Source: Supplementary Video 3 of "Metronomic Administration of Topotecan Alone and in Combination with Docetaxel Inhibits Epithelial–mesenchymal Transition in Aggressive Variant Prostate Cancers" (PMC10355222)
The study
The authors compare human prostate cancer cell lines in gene expression, stem-like markers and invasion, and test low-dose frequent (metronomic) topotecan, alone or with docetaxel.

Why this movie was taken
It belongs to a set of four videos of a PDMS microchannel assay comparing PC-3 cells with PC-3M cells. The file has no descriptive caption, so which line is shown is unsure, and drug treatment cannot be fully excluded. Cells are loaded into a seeding line, allowed to adhere for 10 min, and medium with 10% FBS is placed in another line as chemoattractant. Channels are either 3 × 10 µm (confining) or 10 × 10 µm (width × height); those here look like the narrow type, judged from the scale bar. Single panel, phase contrast, 10x objective, no fluorescent marker. One image every 10 min for 8 h; printed clock 00:00 to 08:00 (hr:min). Scale bar 50 µm.

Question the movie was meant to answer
Do the cells enter the microchannels during the recording, how many, and when?

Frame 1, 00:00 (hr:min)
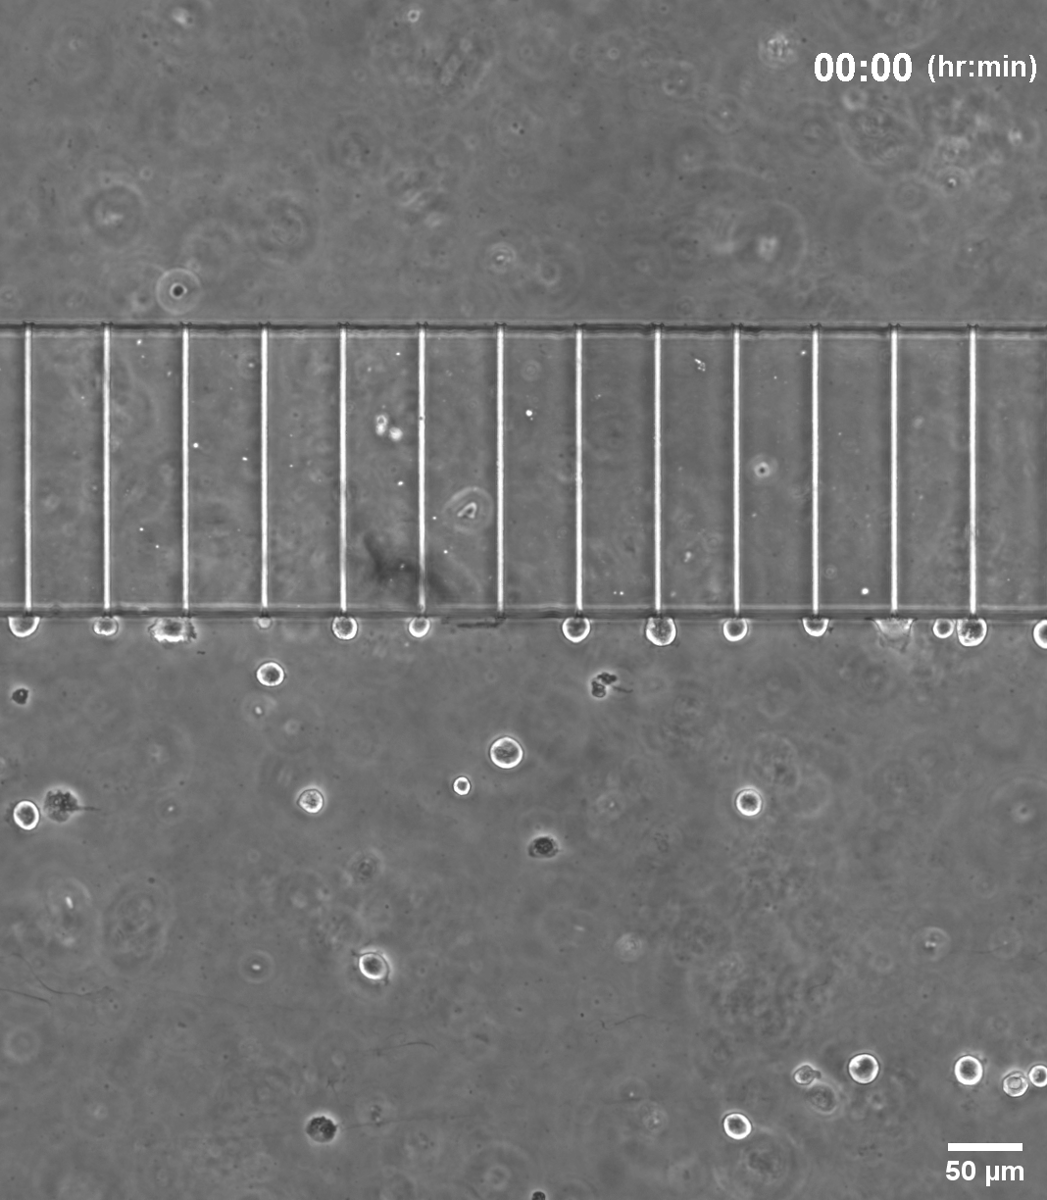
Human prostate cancer cells, either PC-3 or PC-3M, face a row of thirteen channels, each roughly 200 µm long and apparently about 3 µm wide, leading toward serum placed as attractant. To enter, a cell must first adhere through integrins, then polarise and push an actin-rich protrusion into the opening. Actomyosin contraction and traction on the walls must then bring the body through. The cells here are about 15–20 µm across, so both the cytoplasm and the stiffer nucleus would have to deform strongly; in other confinement studies the nucleus is often the limiting step. The assay therefore tests motility, deformability and directional response together.

At this moment the cells have settled but most have not spread: they are round and phase-bright, as expected shortly after detachment and loading. Most channel mouths already hold a cell or small rounded body, probably delivered by loading flow rather than migration, since rounded cells crawl little. Two bodies at the mouths are irregular, one of them fan-shaped, which may be early spreading or damage. The dark, granular bodies in the seeding area are probably dead cells or debris. No cell body is evident inside any channel, so entry starts from zero, although thin protrusions could be hidden by the bright channel outlines.

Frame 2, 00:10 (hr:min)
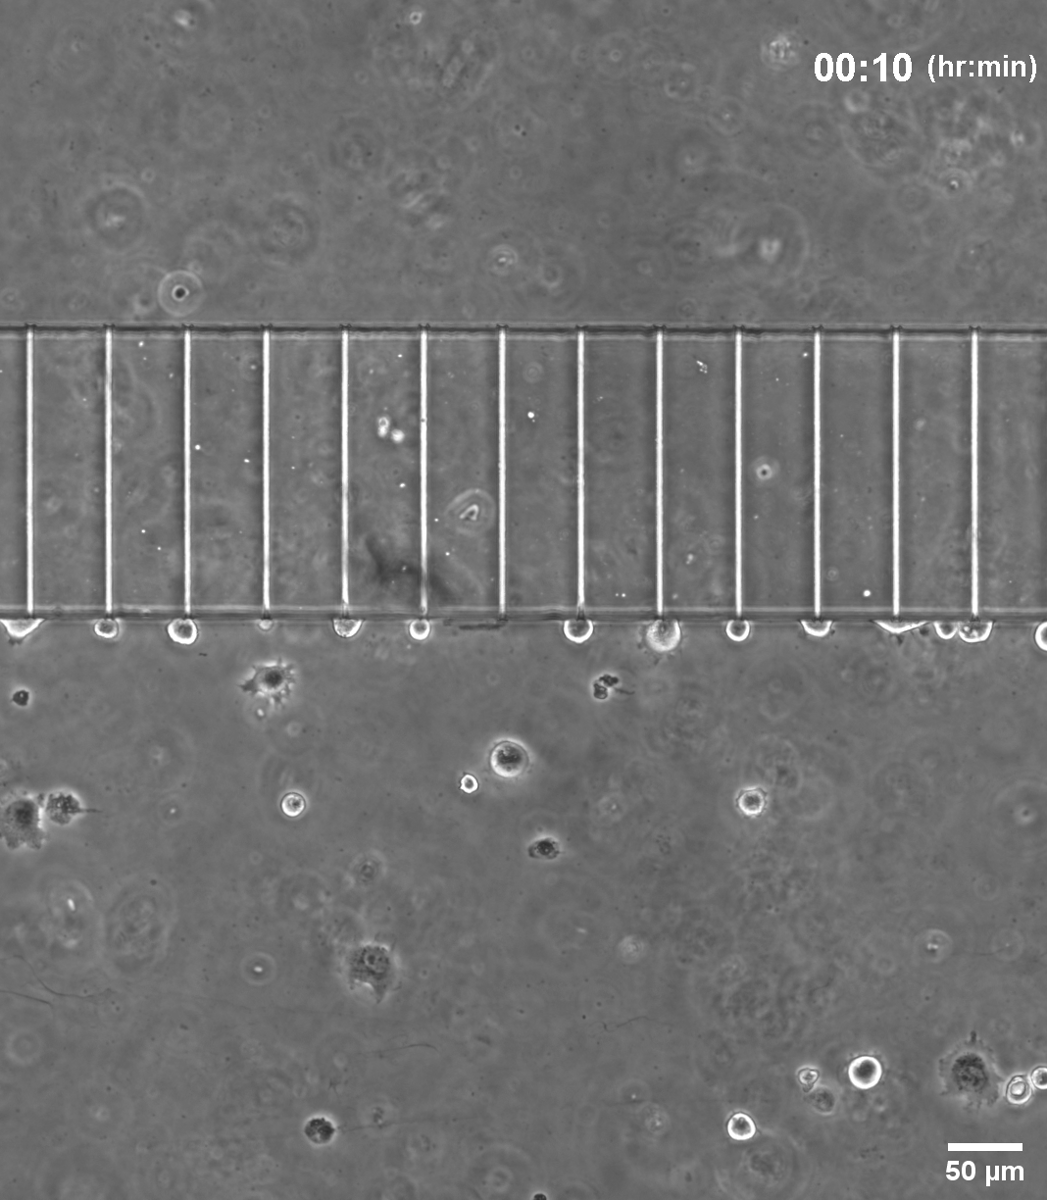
The cells are moving from settling to active adhesion. At least four round, phase-bright cells in the seeding area have become broad, darker and spiky-edged within 10 min. This fits integrin engagement followed by Arp2/3-driven lamellipodia and filopodia, which thin the cell and remove its bright halo. Their edges extend in several directions, so this looks like spreading rather than migration toward serum. Such abrupt darkening could also mean membrane failure; continued edge movement would argue against that.

At the mouths, several cells, including those at the first, fifth and twelfth channels, now lie flatter against the wall, suggesting adhesion to it. The irregular body at the third mouth is now compact and bright, making a living, shape-changing cell more likely than damage, if it is the same cell. The base of the fifth channel looks slightly altered, possibly an early protrusion, but no cell body has clearly entered any channel.

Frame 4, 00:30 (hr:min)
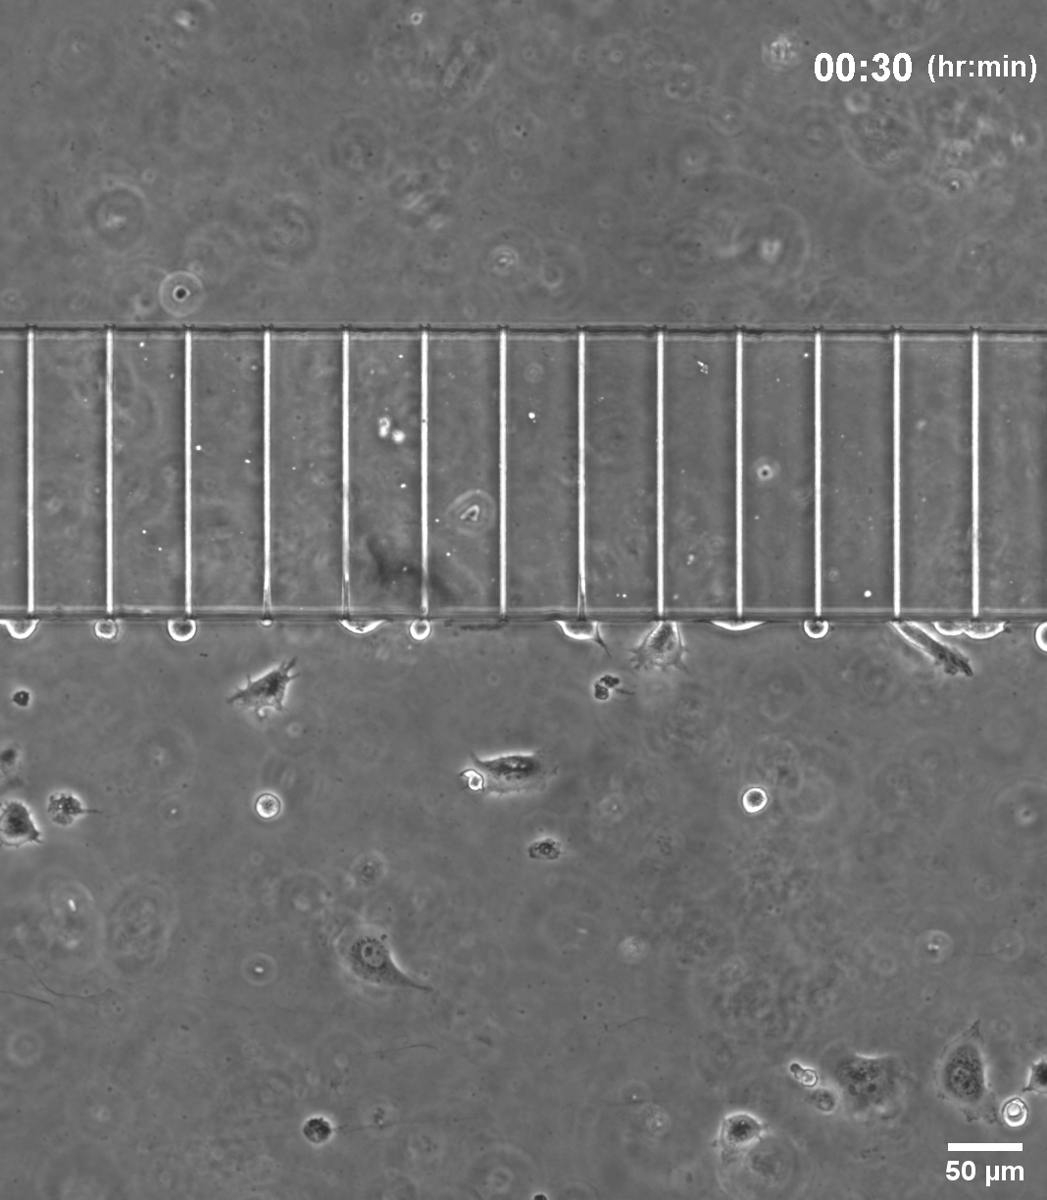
The cells have moved from all-round spreading to polarising, and some are now probing the channels. The bases of the fourth, fifth and eighth channels look split or dark-flanked over roughly 20–30 µm, beginning by 00:20 and clearer now. This fits actin-rich protrusions entering ahead of the body, strengthening the earlier hint at the fifth, though channel-edge optics blur their true tips. No whole cell has clearly entered; the nucleus probably remains outside.

Not every cell commits toward serum. The cell at the twelfth mouth stretches back into the seeding area, and the ninth holds a spiky, spread cell there. The tenth mouth's cell flattens along the wall while the eleventh's rounds up, so early adhesion is reversible.

In the seeding area, a round cell spread within 10 min, and already dark cells have elongated, one growing a long, tapered process. This continued remodelling argues against membrane failure. A round cell drifting sideways is probably still weakly attached.

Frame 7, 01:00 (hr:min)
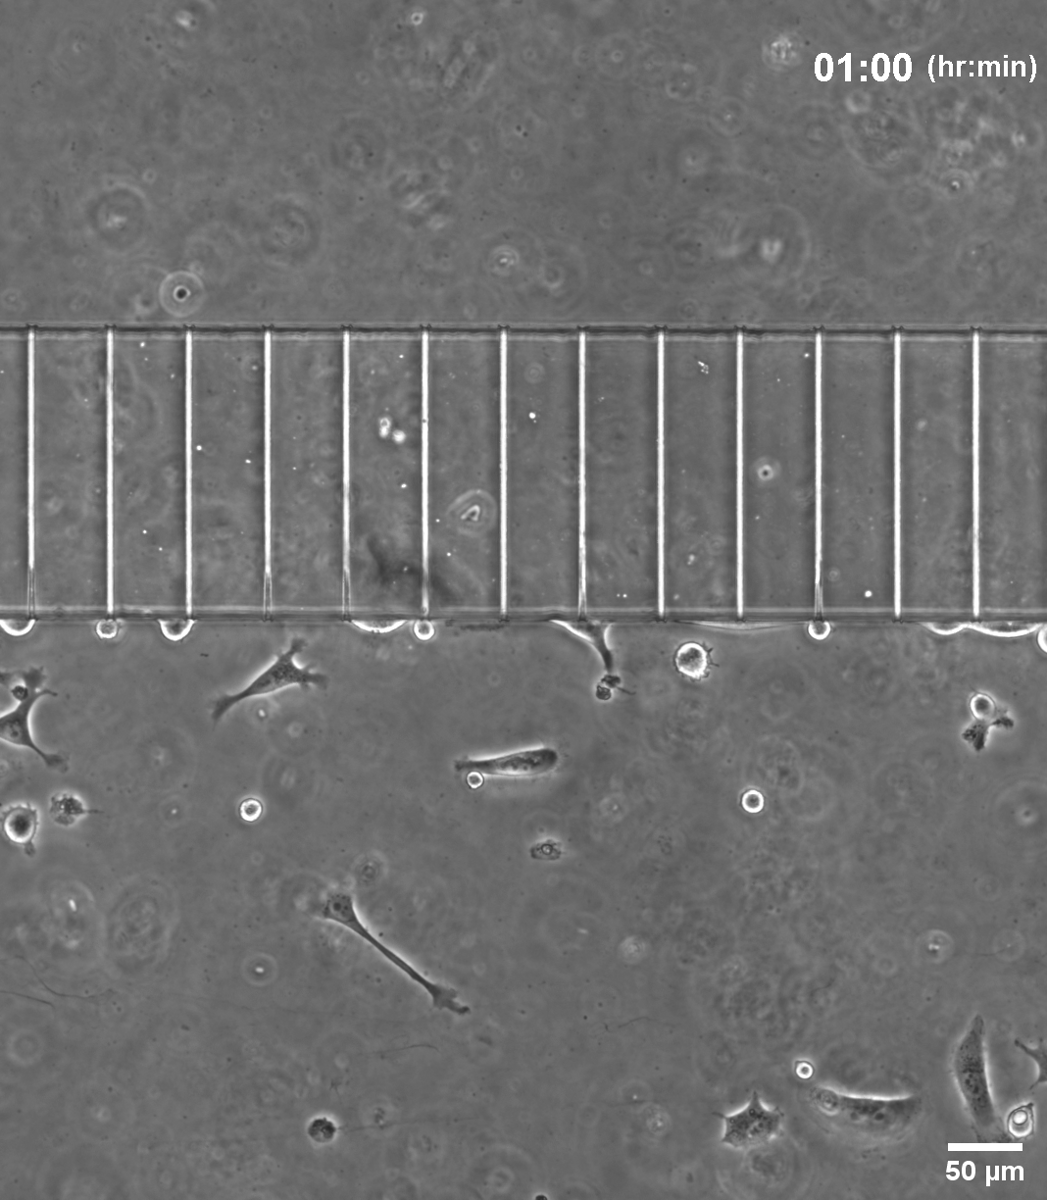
Channel entry is progressing, though unevenly. Dark-flanked segments now occupy the bases of the first, fourth, fifth, eighth and eleventh channels, about 25–55 µm deep, the eighth's being deepest; those in the first and eleventh are new. At the fourth, the small body outside, only about 9 µm wide, shrinks as its segment lengthens and is gone by 00:50, so this is the first complete entry, although it may be a small cell or a fragment. At the first, fifth, eighth and eleventh mouths, much of the cell remains outside, consistent with a leading protrusion waiting for the nucleus. The eighth's cell also holds a long tail in the seeding area, attached to a dark clump, so its rear adhesion may be resisting the pull inward.

Two cells abandoned the wall. The ninth's retracted its processes and rounded up beside it, and the twelfth's crawled away and then partly rounded. Adhesion turnover is likely; mitotic rounding of the ninth's is possible.

In the seeding area, one cell stretched to about 130 µm. Its single nucleus, visible since it spread, sits at the channel-facing end, while a process without a visible nucleus extends the other way, so polarity is not yet uniformly directed toward serum.

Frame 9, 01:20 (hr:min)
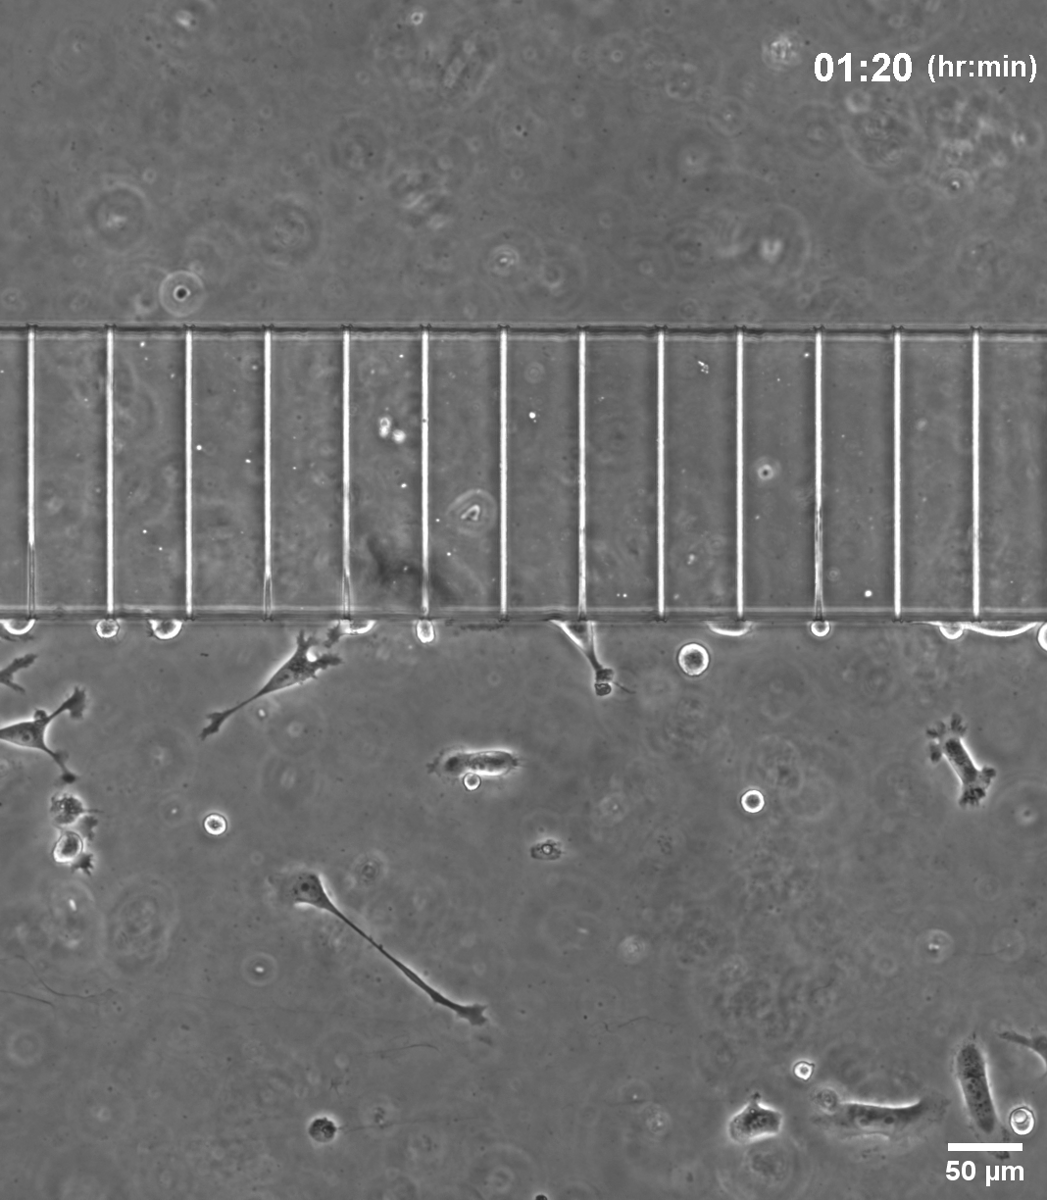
The most committed cells are now driving deeper into the channels, while others stall. The dark-flanked segment advances fastest in the eleventh channel, to roughly 75–80 µm, and in the first to about 50 µm. Both still have a rounded body at the mouth, so the fronts are probably pulling against a nucleus that has not yet passed. The small body in the fourth stays wholly inside but does not advance, so entering does not by itself produce onward migration. At the eighth, the tail stays anchored outside.

At the wall, the fifth and tenth cells draw flattened edges into compact caps near their openings, consistent with actomyosin contraction, while the third's shifts sideways off its mouth. A free cell extends ruffled protrusions up to the wall beside the fifth mouth.

The long cell reaches about 160 µm because both ends advance in opposite directions: two competing fronts rather than polarity purely away from serum. Its one visible nucleus travels with the broad lamella on the channel-facing side, leaving the outer front without a visible nucleus. The twelfth's former occupant respreads, showing its rounding was reversible; the ninth's stays round.

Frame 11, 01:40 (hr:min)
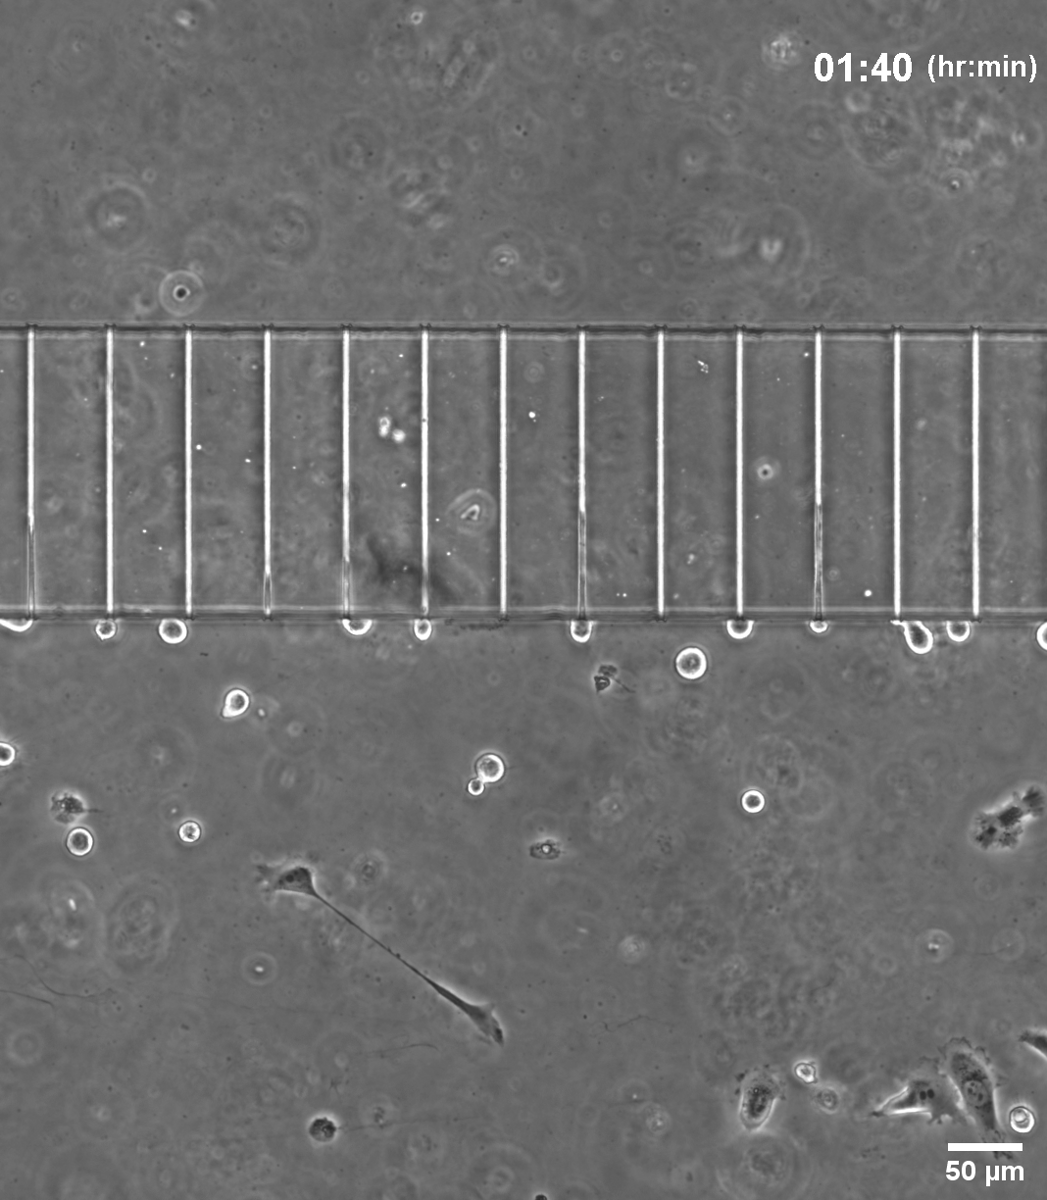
Many cells are shifting from spreading to contraction. The free cell beside the fifth mouth, the cell in mid-seeding area and two near the left edge pull in their processes and become round and phase-bright. This fits rising RhoA/ROCK-driven actomyosin tension with adhesion release; so many rounding within 20 min makes mitosis unlikely for most. It is not global, since the lower cells stay spread.

At the eighth mouth, the rear tail lets go by 01:30 of the dark clump it had held since spreading. The body rounds against the opening while its front reaches about 70 µm, supporting the idea that rear adhesion opposed entry. The first cell's front also advances, to about 65 µm. The eleventh's peaks near 85–90 µm at 01:30, almost halfway along the channel, then falls back to about 75–80 µm, so its reach is already failing. The small body in the fourth hardly moves, though its closed rear edge is just becoming visible inside the mouth. Rounded bodies remain outside the first, eighth and eleventh, so their nuclei probably have too.

The tenth and twelfth cells contract from flat caps without visible entry. The long cell stretches to about 200 µm, its middle thinning and its visible nucleus still in the channel-facing end.

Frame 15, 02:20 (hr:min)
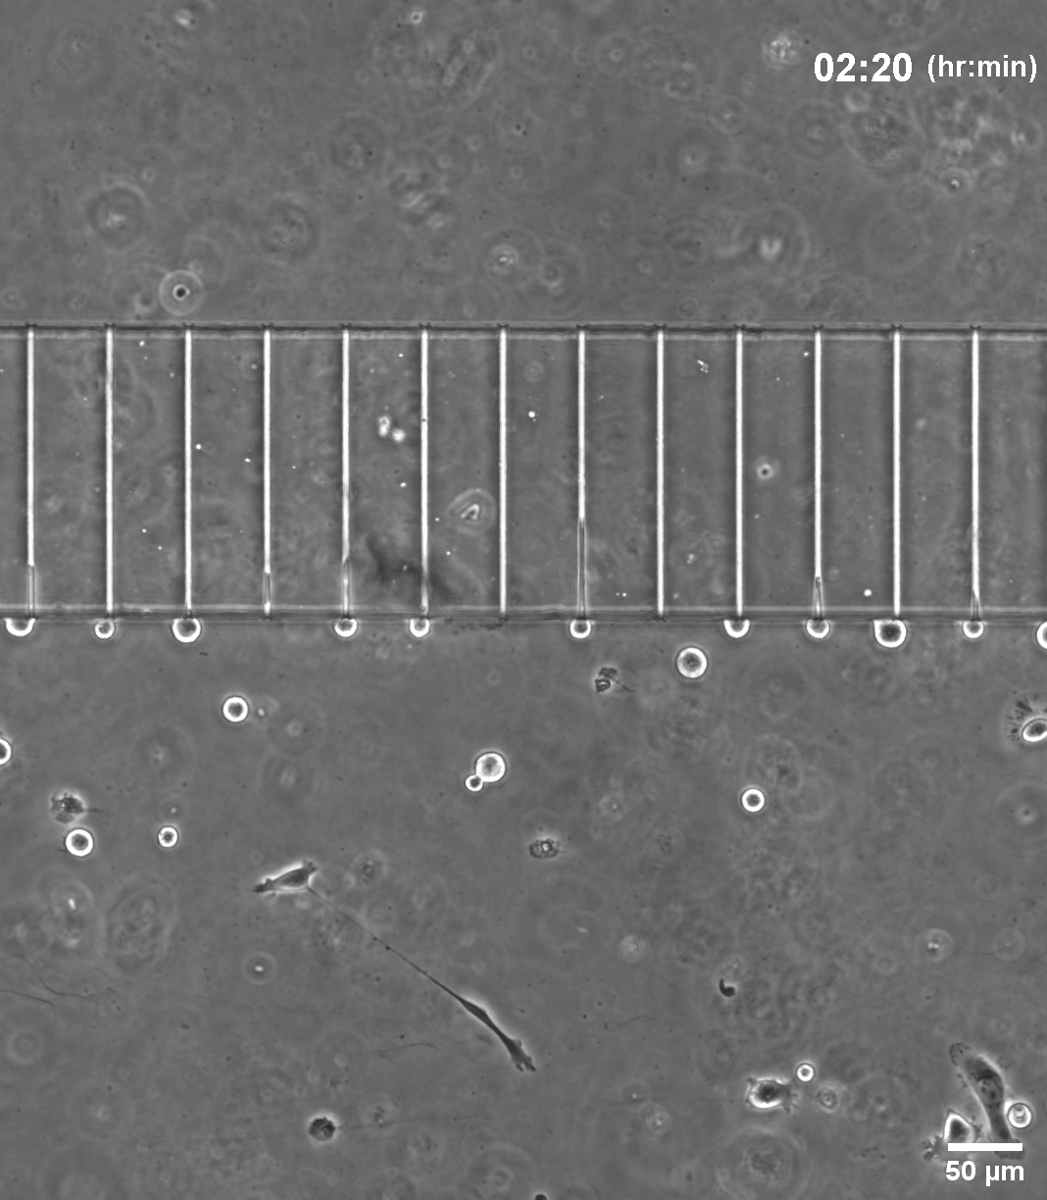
The leading cells are pulling back: their channel protrusions prove reversible, and the bodies have not followed. The eleventh cell's front drops from about 75 µm to 50 µm or less by 01:50, then to roughly 25–30 µm, while its body outside swells. Cytoplasm is probably returning to it as front adhesion fails and actomyosin retracts the protrusion. The first cell withdraws more gradually, to about 35 µm. The eighth holds near 65 µm, so losing its tail did not bring entry, weakening my idea that rear adhesion was the main restraint; nuclear resistance or weak wall traction remain plausible. The small body in the fourth now shows a closed rear edge just inside the mouth, confirming that it is wholly enclosed.

Recruitment continues: the twelfth cell contracts up to its opening, and the thirteenth centres on its mouth and sends in a short, roughly 15–20 µm protrusion.

In the seeding area, the cell at the right edge first spreads all round, then repolarises with a fan-shaped lamella, moving about 50 µm toward the channels. The long cell's ends keep separating, leaving a thread that may break. Since it began as one cell with a single visible nucleus, its outer end is probably cytoplasm being pulled away from the nucleated part.

